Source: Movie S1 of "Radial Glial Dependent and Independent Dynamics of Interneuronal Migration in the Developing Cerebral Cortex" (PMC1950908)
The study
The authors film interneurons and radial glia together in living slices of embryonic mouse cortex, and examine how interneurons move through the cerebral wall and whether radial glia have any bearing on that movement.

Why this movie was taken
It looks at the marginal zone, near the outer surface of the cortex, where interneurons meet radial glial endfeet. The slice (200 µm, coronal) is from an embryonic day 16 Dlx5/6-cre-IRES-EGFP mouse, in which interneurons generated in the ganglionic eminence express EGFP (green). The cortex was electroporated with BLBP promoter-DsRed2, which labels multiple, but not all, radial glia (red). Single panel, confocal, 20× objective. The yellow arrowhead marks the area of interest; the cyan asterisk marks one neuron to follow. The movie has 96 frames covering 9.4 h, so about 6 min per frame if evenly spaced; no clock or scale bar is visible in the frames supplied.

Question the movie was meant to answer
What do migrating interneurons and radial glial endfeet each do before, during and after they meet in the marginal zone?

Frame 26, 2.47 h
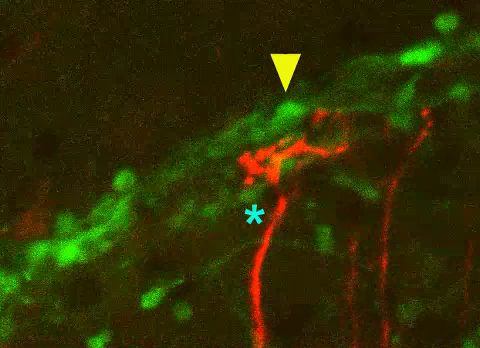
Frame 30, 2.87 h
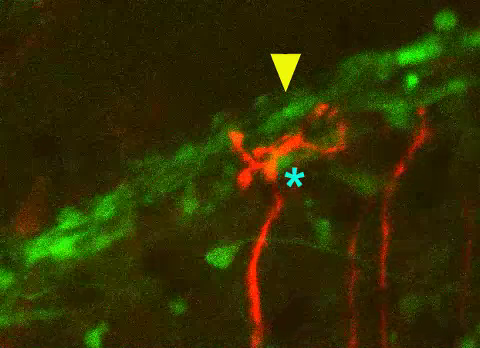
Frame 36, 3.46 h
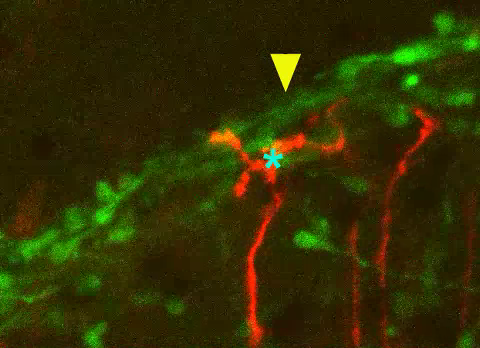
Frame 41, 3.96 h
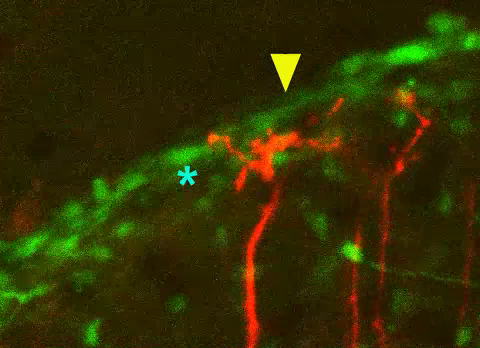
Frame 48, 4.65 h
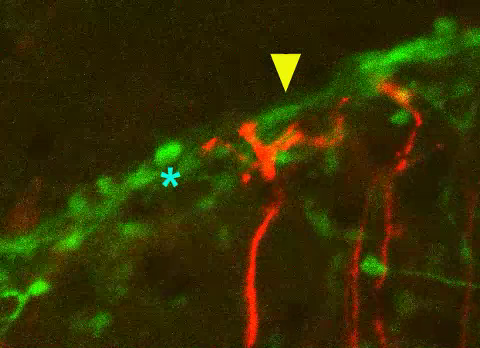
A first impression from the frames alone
The interneuron reaches the endfoot, lingers among its branches, then leaves toward the side it came from. Frames show a dim soma arriving below the arbor by 2.47 h, EGFP held in the crook until about 3.3 h, then an elongated bright soma emerging on the approach side by about 3.9 h and rounding up there by 4.25 h. A reversal after a pause of several frames would mean an endfoot can be a decision point rather than only an obstacle. Whether contact causes the turn is inference. Cell identity is also less than certain: the cell that arrives is dim, the cell that leaves is bright, and another EGFP-positive cell occupies the crook in between, so the track rests partly on the authors' asterisk.

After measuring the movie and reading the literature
Interneuron pauses at glial endfoot, then turns back
In one film, a migrating nerve cell in embryonic mouse cortex appears to reach the branched tip of a support cell, stay about an hour and a half, and leave towards the side it came from; the authors report this themselves, and the film proves neither that it is one cell throughout nor that contact causes the turn.

Two things this film cannot settle come first. No soma is resolved through the pause, so that one cell arrives and leaves is an inference; and nothing here tests whether the endfoot causes the turn. The count is one asterisked cell in one event.

Within those limits the reader's description mostly holds, and the authors published it. The movie's caption says the asterisked neuron "turns back after contact with radial glia"; the Results give 11.2% turning back at endfeet and 7.7% pausing, and Figure 3A plots it.

The file is 48 frames shown twice. With 9.4 h over 47 intervals a frame is about 12 min, and the later "repeat" is the same event.

The approach is seen: a bright soma leaves the lateral stream at frame 18, passes a stationary cell that stays behind, and reaches the stem by frames 26-27. The departure is seen: at frame 35 the crook signal stretches, a second peak splits off, crosses the arbor and rounds up on the approach side by frames 42-44.

The pause is the weak link. The asterisk moves at frame 28 onto EGFP that is in the crook from first frame to last. For one cell: the patch covers 260-300 px before, 331-392 during, 641 at frame 35 and 212-294 from frame 38; and the arriver started as bright as the leaver ends. Against: part of that patch is hidden by the asterisk, and in a nearly asterisk-free region the rise is small (25.7 to 29.2), shows no step at frame 28, jumps at frame 35, and is equalled at frame 48 with no visitor. The leaver may simply have come into focus. I therefore put one cell at about 0.55, down from my first estimate.

Figure S1 and Movie S1a do not help: they match about frame 33 and mark a contact at the left arm tip, whereas the asterisk is at the crook.

The return is about 80 px nearer the pia than the approach. It is a detail from one cell.

On cause, the evidence is even or unfavourable. The other endfoot movie, S2, shows turning towards, so endfoot reversal repeats in 0 of 1. S12 shows reversal at a glial soma. But in S18, with no labelled glia, the asterisk also reverses and returns more pially. Unlabelled endfeet could be involved there, so this is not a clean control. Mutants lacking endfeet hold about 40% more marginal zone interneurons, which supports an influence of endfeet in general, not this turn.

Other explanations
1. Two-cell swap: the arriver fades at f28 and another cell, in or above the crook, leaves. For: lit crook throughout, weak mass balance, EGFP jump at f35 rather than f28. Against: crook area up after arrival and down after departure. 0.40, including 2.
2. The leaver is the original resident and the arriver replaces it. For: overlapping cells cannot be told apart. Against: the crook patch keeps its place through f34-48.
3. The leaver is the cell at the left arm tip (Figure S1 contact). Against: a rounded EGFP patch stays at that arm while the leaving peak crosses the arbor. 0.05.
4. A true reversal but unrelated to this endfoot. For: in S18 the asterisk goes out to x = 331 (f45) and back to 187 (f62) with no labelled glia; the paper finds 18-21% moving cortex to ganglionic eminence in VZ, IZ and CP. Against: unlabelled endfeet are present in S18 too, and here the turn follows occupancy of this arbor. About as likely as contact guidance, given one cell.
5. Drift or file artefact. Against: drift is far smaller than the excursion. The loop does give a false second event.

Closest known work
Nearest: PMC1950908 (source, opened): same cell, same claim, with percentages from a large sample. Left as new: only the identity gap and the more pial exit of one cell.
PMC9974137 (opened at search passages): Myh10 mutants lacking endfeet have about 40% more LHX6+ cells in the marginal zone; Myh9 or Myh10 loss reduces contact with the basement membrane. Same: endfeet affect marginal zone interneurons. Differs: cell counts in the passages read, no reversals of single cells.
PMC3236753 (opened at search passages): in vivo multidirectional tangential migration in the neonatal marginal zone; glia not treated in the passages seen. It cites Tanaka et al. 2009, "Random walk behavior of migrating cortical interneurons in the marginal zone", known here by title only.

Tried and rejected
Frames 49-96 as a repeat: rejected, same frames. Total arbor EGFP as identity test: uninformative, 107-181 units with large swings from the overlying stream. Crook mass balance with and without asterisk-covered pixels: weak. The window starting at f30 ranks first of 25 overlapping windows, but it contains f35, and neighbouring windows are not independent. Red bleed-through as crook green: small, 41.8 in the stem against 35.6 beside it. Asterisk jump at f18-19 as a handover to the stationary cell: rejected, that cell stays while a brighter one passes. Entry from the right at f35: not supported. NOT RUN: matched reversal rate away from labelled endfeet (unlabelled glia make every position a possible contact; crowded stream); z-stack identity and endfoot ablation (no data).

